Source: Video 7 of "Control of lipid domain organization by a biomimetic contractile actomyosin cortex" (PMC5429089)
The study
The authors build a cell-free "minimal actin cortex", in which biotinylated actin filaments (rabbit skeletal actin) are coupled through neutravidin to a biotinylated lipid in an artificial, phase-separated membrane. They use it to test how actin filaments and myosin affect the lateral organization of lipid domains. No cells are present.

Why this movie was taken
It belongs to the experiments in which myosin filaments (myofilaments) and ATP are added to the actin layer, here on a mica-supported bilayer of DOPC:PSM:cholesterol 3:3:1. Left: membrane dye DiD, which labels the liquid-disordered phase, so liquid-ordered (Lo) domains are dark (shown in grey, red in the merge). Middle: actin filaments labelled with Alexa-488-phalloidin (grey, green in the merge). Right: merge. TIRF microscopy; original sequence 493 images, 5 s apart, about 41 min in total. This file has about 125 frames, so it probably skips images (roughly 20 s per frame). Scale bar 5 µm.

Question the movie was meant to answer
What happens to the actin filaments and to the Lo domains over time when myofilaments and ATP are present?

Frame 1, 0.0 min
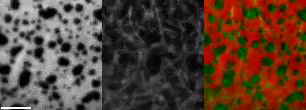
This is a cell-free cortex: a lipid bilayer on mica, with actin filaments held to it through biotin–neutravidin–lipid links. Sphingomyelin and cholesterol pack into liquid-ordered (Lo) domains, which exclude DiD, within a DOPC-rich disordered phase. Line tension at the phase boundary favours round domains that fuse, while support drag and the lipids pinned to actin oppose this. The phalloidin that labels the filaments also stabilizes them, so loss of signal would more likely mean breakage or transport than ordinary depolymerization. Myofilaments carry many ATP-driven heads; in a similar cortex they buckled, broke and compacted membrane-bound filaments (PMC3545444). The test is whether that force remodels the actin and, through the anchors, moves or reshapes the domains.

At the start, the membrane is already phase-separated into many scattered domains, from less than 0.5 µm to about 2 µm across, with a few elongated ones near 3 µm long. Most are compact, but some are elongated or lobed, perhaps from incomplete fusion or constraint by actin. The actin is a dim, spread-out mesh of filaments and thin bundles with gaps, and has not gathered into bright foci. It already favours the Lo domains: its signal is about 1.8 times higher over them than over the disordered phase. The anchors therefore probably sit mainly in Lo lipid, as DSPE-PEG-biotin does in related membranes (PMC3957580), so force on the actin can act on the domains directly. The myosin is not visualized, so whether it is already pulling cannot be judged from one frame.

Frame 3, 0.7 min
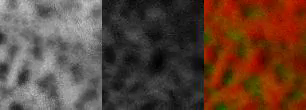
The membrane and its actin layer are essentially at rest between the first two images. Domains keep their positions and outlines, neighbours that nearly touch do not fuse, and lobed domains do not round up. Actin filaments and bundles also stay in place. The clock of a wider recording of this field (Video 5) puts these images only 5 s apart, but the same stillness lasts there for the whole 45 s before the disturbance. Line tension should be rounding these domains, so something is holding them on this timescale, probably drag from the mica, pinning by anchored actin, or both. Nothing yet suggests that myosin is contracting the network.

By 0.7 min both channels have blurred together, which fits a loss of focus better than lipid mixing or actin breakage. The largest domains and the main gap in the actin are still recognizable where they were, so the large-scale phase pattern persists. The disturbance may mark the addition of myofilaments and ATP, but the frames cannot confirm that. The fate of small domains and single filaments cannot be judged until focus returns.

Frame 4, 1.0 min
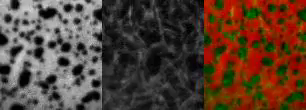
The membrane and actin shown here are in their state before the disturbance: this image repeats the one at 0.0 min, down to the noise. It is therefore no evidence that the layer recovered from the blur, and it gives no new time point for rounding, fusion or myosin action. It serves as a clear reference for the uncontracted cortex, with sharply DiD-poor Lo domains, an actin mesh of thin, often curved filaments or bundles that is denser over those domains, an open main gap and no bright foci.

The real recovery is visible in the wider recording of this field (Video 5). There the Lo domains come back into focus in place within 10–15 s of the blur, which supports a loss of focus rather than lipid mixing. The actin also returns as a mesh, with the straight filament above the main gap still recognizable, and only afterwards becomes patchy. The mesh thus survived the disturbance itself, and contraction followed soon after, as expected if myofilaments arrived with it; without a myosin label this remains an inference.

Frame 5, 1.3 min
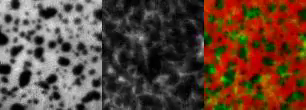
The actin layer has begun to contract. Since the disturbance, about 40 s before by the clock of the wider recording, the evenly spread mesh has become patchy: actin has gathered into several brighter clumps joined by short, thick strands, with darker spaces opening between them. Long filaments of the original mesh, including the straight one above the main gap, are gone or displaced, and the gap has narrowed and changed outline. Signal rising in clumps while neighbouring areas darken points to transport of filaments rather than simple loss. Myofilaments are probably now sliding filaments together, perhaps buckling and breaking some. This strengthens the idea that the disturbance at 0.7 min was their addition, although myosin remains unseen.

The Lo domains have barely responded, keeping their positions and shapes without clear fusion. Actin is therefore moving before the domains do. It still averages about 1.8 times brighter over Lo domains, but the brightest actin is less confined to them: about 63% of it lies there, against 78% before, while the domains fill about a third of the area. Filaments are thus being drawn across domain edges. Their Lo-preferring anchors may slide within domains or be dragged out of them, while drag from the mica holds the much larger domains back.

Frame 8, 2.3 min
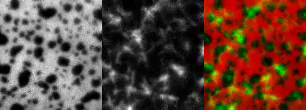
Contraction is concentrating the actin into fewer, denser foci. The haze of filaments between clumps has thinned, the main gap now merges with neighbouring actin-poor areas, and several clumps have brightened with short arms still attached. Most of the rearrangement came early in this minute; by its end many foci and curved bundles were holding their places.

Not every clump lasts: the one beside the large elongated domain dispersed or moved within 20 s, while the upper central one persisted and grew. Late on, a streak-like bundle to the left shortened into a compact spot, as expected if myofilaments slide filaments inward. Breakage probably frees some pieces to be gathered, and as links between foci are lost, contraction should become more local.

The Lo domains still keep their positions and outlines, even where a bright focus sits over one at lower right. Other foci lie between domains, and only about half of the brightest actin is now over Lo domains, still more than their third of the area. Forces that rearrange actin are therefore not yet visibly moving the domains, perhaps because the Lo-preferring anchors slide within domains or are pulled across their edges while mica drag holds the domains.

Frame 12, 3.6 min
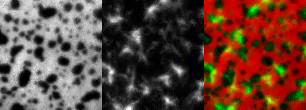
Contraction continues but is becoming more local: separate bundles shorten into their own foci instead of the whole layer gathering. The streak-like bundle at lower right draws in toward its middle and is a compact spot by 3.0 min. The arched bundle below the upper central focus is more revealing. Its left leg first straightens and swings outward, as if pulled taut, then retracts into the apex between 3.0 and 3.6 min. Probably its far end detached or broke, and myofilaments, working against anchor drag, reeled it in; free elastic recoil should be faster.

Thin strands still reach out from several foci, and faint filaments persist at upper right, so the network is not fully disconnected. Foci surrounded by cleared membrane may be running out of filaments within reach.

The first domain response appears at upper left, where a focus has condensed across a domain and its small neighbour. The small one edges toward the larger by about 0.1 µm, and DiD in the strip between them falls from roughly three quarters to half of its level in the surrounding membrane. Actin that grips both domains is probably drawing them together, although no myosin-free membrane is shown for comparison. Most other Lo domains stay put, including large ones under dense foci, so a focus does not always displace a domain.

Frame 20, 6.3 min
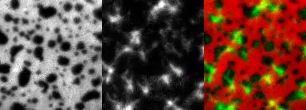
Contraction has moved into a slower coarsening stage, in which small clumps join larger ones. At upper right, a faint actin clump first compacts and brightens in place until about 5.0 min, then travels toward the large top focus and joins its broad arc by 6.0 min. Movement after such a delay suggests that myofilaments were loading a faint, unresolved link until the clump's restraints gave way.

Elsewhere, links are changing. The strand below the upper central focus thins to a gap as that focus becomes compact, and the upright bundle at lower left shortens toward its lower end. Meanwhile, a thin arched bundle appears from about 5.0 min, joining the neighbouring clump to the left-hand focus. It retraces part of the leg I described as reeled in at 3.6 min, which may instead have been partly out of the TIRF field.

The Lo domain pair at upper left now joins through a neck beneath its focus, the first fusion. DiD between them has sunk to about 30% of the surrounding level, and the small partner has moved about 0.2 µm toward a larger one that hardly moved. Movement under an actin focus supports pulling or squeezing, with line tension then widening the neck. Most other domains, even near the moving clump at upper right, hold their places.

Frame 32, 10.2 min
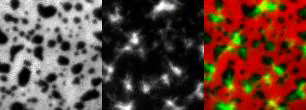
The actin layer has slowed into local compaction: most foci hold their positions while gathering their own arms. The top focus tightens from a broad arc into a dense bar. The upright bundle at lower left keeps retracting toward its lower end, clearing actin from the upper part of the large domain beneath it. At upper right, faint curved filaments gather into dim patches, so that area is contractile after all, only weakly. The arched bundle thins late but moves its end foci little, so it probably carries too little force to overcome anchor drag.

The large domains remain nearly in place, even as actin slides across one, so its Lo-preferring anchors are probably slipping within the domain. The neck between the fused pair at upper left thickens as DiD is cleared from it, as expected once line tension acts on a continuous boundary. At the right edge, two larger domains beneath a dense focus begin to close on each other: the DiD signal in the strip between them falls from about 64% to 50% of the surrounding level. Actin condensing over that contact may be squeezing out disordered membrane, though slow growth of either domain could do the same.

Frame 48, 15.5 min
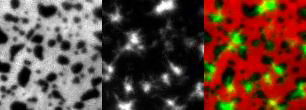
Actin contraction has become slow and local, while more Lo domains join near dense actin. The top focus tightens from an uneven bar into a compact mass, and the lower-left bundle keeps drawing toward its lower end. A faint patch on a neighbouring domain also condenses toward one side of it. Most other foci hold position, probably because few bridging filaments remain. The arched bundle did not fail after its late thinning: it still spans its two foci.

The largest change is at the right edge, where two sizeable domains join beneath a dense focus: the strip between them loses half its remaining DiD and is a neck by about 14–15 min. Beside the upper central focus, small neighbouring domains become an oblique rod by about 12–13 min. At top right, a domain under the compacting focus joins its neighbour through a neck that becomes clear between about 12 and 14 min. Actin may be pulling or squeezing these domains together, although chance contact remains possible. The rod and the narrower neck do not round up, so drag or actin is probably resisting line tension. Most other large domains barely move, so any actin effect is local.

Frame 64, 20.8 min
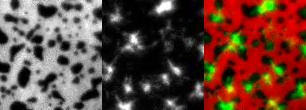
The actin layer is now close to mechanical standstill, while the membrane continues to change slowly at a few contacts. Nearly all foci hold position and keep their short arms, probably because few filaments still bridge them or because myosin pull is balanced by anchor drag. Spent ATP would look the same. The arched bundle spans its two foci until about 19.8 min, then thins abruptly in its middle to a faint strand by 20.2 min. Neither focus recoils, so it carried little tension. Part of the bundle has probably broken or detached, leaving a few filaments.

Below centre, two neighbouring Lo domains join through a neck between about 17 and 18.5 min, with an actin focus over the lower one. They had stayed close but separate for many minutes, and that focus hardly moves, so chance contact or slow squeezing by actin fits better than fresh dragging. The pair remains dumbbell-shaped, so line tension still cannot round it quickly. At the right edge, by contrast, the neck between the two larger domains widens into a broad bridge. The oblique rod and the small domain at its tip also seem to be joining, near the resolution limit. Most other large domains stay in place.

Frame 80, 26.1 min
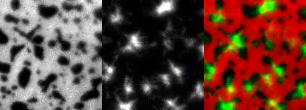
The densest actin is still tightening slowly, and the membrane beside it keeps changing. Most foci hold position, but the upper central focus goes from a core with separate lower lobes to one merged oblique mass by about 25 min. At its edge, the string of small Lo domains to the upper left becomes a continuous rod, and by 23.5–24.5 min it meets the oblique rod in a V touching the domain beneath the focus. Both rods point toward the focus, so pull through anchored filaments probably helped, although these small domains already lay in rows. They stay thin instead of rounding, which suggests that actin or mica drag opposes line tension. Under the focus, the strip between its two larger domains also narrows.

To the right, a small domain joins its larger neighbour as a tail at about 24.5–25 min, just as a faint actin strand extends over the contact. The actin there is sparse, but it may still have closed the gap.

Many isolated submicrometre domains have meanwhile faded without touching a neighbour, while large ones keep their contrast. They are probably dissolving into the larger domains by lipid exchange, a spontaneous coarsening that needs no myosin.

The arched bundle remains a thin, faint strand between its foci. The largest domains otherwise stay in place.

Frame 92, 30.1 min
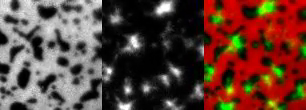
Dense actin has almost stopped moving, but the two sizeable Lo domains beside and beneath the upper central focus now fuse. The strip of disordered membrane between them had been losing DiD for more than ten minutes, from about half of the surrounding level to a quarter by 26 min; it then closes within about a minute, and a neck is clear by 28.1 min. The neck widens into one waisted domain by 30.1 min, its side toward the arched bundle already straight and a notch of about 0.4 µm left on the other. Final contact is therefore quick, while approach and reshaping take minutes, as expected if line tension widens the neck against drag from the mica and anchored actin. Slow approach beneath a focus that hardly shifts favours steady squeezing or drainage of the strip over a sudden chance contact, although slow domain growth could also close it.

To the right, the tail joined around 25 min also thickens and blends into its larger neighbour, so line tension can slowly reshape domains where actin is sparse. By contrast, the V-shaped rods stay thin, suggesting extra local constraint, perhaps from actin. The arched bundle remains a faint strand without moving the upper central focus, so it still seems to carry little tension.

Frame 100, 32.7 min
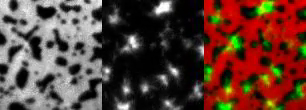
The actin layer is nearly at standstill, and the membrane has little left to do. The newly fused Lo domain under the upper central focus keeps one continuous body about 1.5 µm wide at its waist. The side facing the arched bundle is straight, and the notch on the other side shrinks only slightly, from about 0.42 to 0.38 µm. The focus hardly moves meanwhile, so line tension working against drag explains this slow change better than fresh actin pull. The V-shaped rods remain thin and have not flowed into that domain; whether they truly join it is still at the resolution limit. Satellite domains look more separate at 32.7 min because focus has sharpened, not because domains have split.

The left-hand focus is the exception among the actin foci: it edges away from the arched bundle by about 0.1 µm as the bundle's lower end thins almost to nothing. Loss of that link may have let it yield to pull from the lobe on its far side.

A DiD-rich band runs along the arched bundle's path, about 20% brighter than the surrounding membrane. It was there, equally bright, before contraction, so the bundle did not draw it out; a fold or adhering lipid is more likely.

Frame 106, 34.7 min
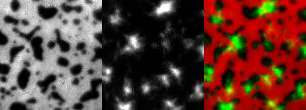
The actin layer and the membrane both stay essentially arrested over these two minutes. The foci keep their positions and short arms, and the small shift shared by foci and domains is stage drift rather than transport. Myofilaments may still be holding tension against the anchors, or ATP may have run low; the lack of movement cannot separate these.

The Lo domains show no new fusion. The domain formed under the upper central focus keeps its remaining notch, which shrinks by at most a few hundredths of a micrometre. The V-shaped rods stay thin, and the pair below centre is still lobed about 17 min after joining. Some small domains persist beside much larger ones, but many that were isolated have faded since the start without merging. Lipid exchange between domains is therefore probably adding slowly to the coarsening that contacts produce.

The DiD-rich band keeps its strength although the arched actin bundle is now hardly visible, so pull by that bundle is not evidently needed to maintain it. Adhering lipid or a stable membrane fold remains possible.

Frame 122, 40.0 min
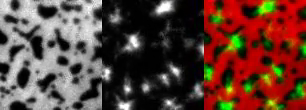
The membrane keeps relaxing locally while most of the actin stays arrested. The Lo domain under the upper central focus slowly fills its remaining notch, from about 0.33 µm at 34.7 min to 0.2 µm by 38–40 min, leaving a tapered bar with only a slight waist. The focus over it hardly changes shape or position, so line tension pulling in the boundary against drag explains this better than renewed myosin pull. About 12 min after the neck formed, the domain is still elongated, showing how strong the resistance is.

The neighbouring V-shaped rods stay thin. Their junction with this domain is now about as DiD-poor as the necks within the rods, so they are probably connected, but they still do not flow into it. Other lobed domains and the remaining satellites hold their places.

One focus does move: the left-hand one slides about 0.3 µm further from the upper central focus, toward its own lower lobe, while the others hold within about 0.1 µm. Some local compaction therefore continues, perhaps by motors that are still active, though slow relaxation could look similar. Myosin has probably left a lasting pattern of separate actin foci, with domain changes confined mainly to a few contacts.

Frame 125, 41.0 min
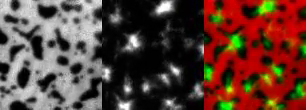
The actin layer and the membrane end the movie essentially at rest. Over this last minute the actin foci keep their short arms and the Lo domains neither move nor fuse. The fused domain beneath the upper central focus is still an elongated bar with a shallow notch of about 0.2 µm. The thin V-shaped rods beside it persist, so drag or actin still holds line tension in check.

Over the whole movie, the actin, probably driven by myofilaments, condensed within minutes into separate foci, increasingly over Lo domains: its signal there is now about 3.4 times that over the disordered phase, against 1.8 at the start. The Lo domains responded more slowly and locally. The first pair joined under a focus by about 6 min, and later pairs, including two of sizeable domains, mostly joined under or beside dense actin, while most large domains stayed in place. Actin pull probably helped several of these contacts form. However, isolated small domains also faded without contact, so spontaneous coarsening was running too, and there is no myosin-free comparison here. Whether the final near-standstill reflects balanced tension, lost links or spent ATP remains open.

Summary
This cell-free cortex couples actin filaments through neutravidin to lipids in a membrane divided into Lo domains and a fluid, DiD-rich phase. Actin is about 1.8 times denser over Lo domains from the start, so the anchors probably sit mainly in Lo lipid and can pull on domains directly. Mica drag resists domain motion, while line tension favours round, fused domains.

The actin began as a spread mesh. After a loss of focus at 0.7 min (the image at 1.0 min repeats the first one), it was patchy by 1.3 min and gathered into separate foci by 2.3–3.6 min. Until about 15 min, the foci compacted, drew in their arms and sometimes merged; afterwards nearly all stopped, except that the left-hand focus slid about 0.5 µm after 26 min.

The Lo domains barely moved during the fastest contraction, but the first pair joined under the upper left focus between about 3 and 6 min. Two sizeable domains joined under the right-edge focus by about 15 min, small domains formed thin rods by 12–25 min, and a second sizeable pair fused beneath the upper central focus at about 28 min, becoming a tapered bar by 40 min. Most other large domains stayed in place.

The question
The movie answers the actin half clearly and the domain half partly. Filaments condense from a mesh (0.0 min) into clumps (2.3 min) and then isolated dense foci (15.5 min) that persist to 41.0 min. The actin excess over Lo domains grows to about 3.4-fold.

Lo domains join and change shape mostly under or beside foci. The best evidence for force is that a small domain moves about 0.2 µm toward its neighbour beneath a condensing focus (2.3–6.3 min), and that thin rods form beside the upper central focus; line tension alone should round domains. Fusion itself is weaker evidence because contact can arise spontaneously. Myosin is unseen and there is no myosin-free control, so causation remains unproven here.

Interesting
1. Domains respond over minutes, the actin within one. Anchors may slide within Lo domains or be pulled across their edges: the share of the brightest actin over Lo domains falls from 78% to about 53% during fast contraction, then recovers to about 70%. The figures are clear, the mechanism uncertain. Tracking labelled anchors while varying their density, and repeating on a less adherent support, would test this.

2. Coarsening has two routes. Besides fusion near foci, many isolated submicrometre domains fade without contact while large ones keep their contrast, probably by lipid exchange. I am fairly confident of the fading, less of its cause. The same membrane with actin but no myosin would show how much coarsening is spontaneous.

3. The thin rods persist for over 15 min. Residual actin tension may hold them, or drag may merely preserve shapes made earlier. Severing the actin or inhibiting myosin late should show whether they relax. The domain beside the arched bundle is a weaker case, because its outline was already concave at 0.0 min.

4. A DiD-rich band beside the arched bundle's path is about 20% brighter than its surroundings from 0.0 min to the end, before and after the bundle. It is probably a pre-existing fold or adhering lipid. A second lipid dye and height imaging, for instance by AFM, could distinguish these.

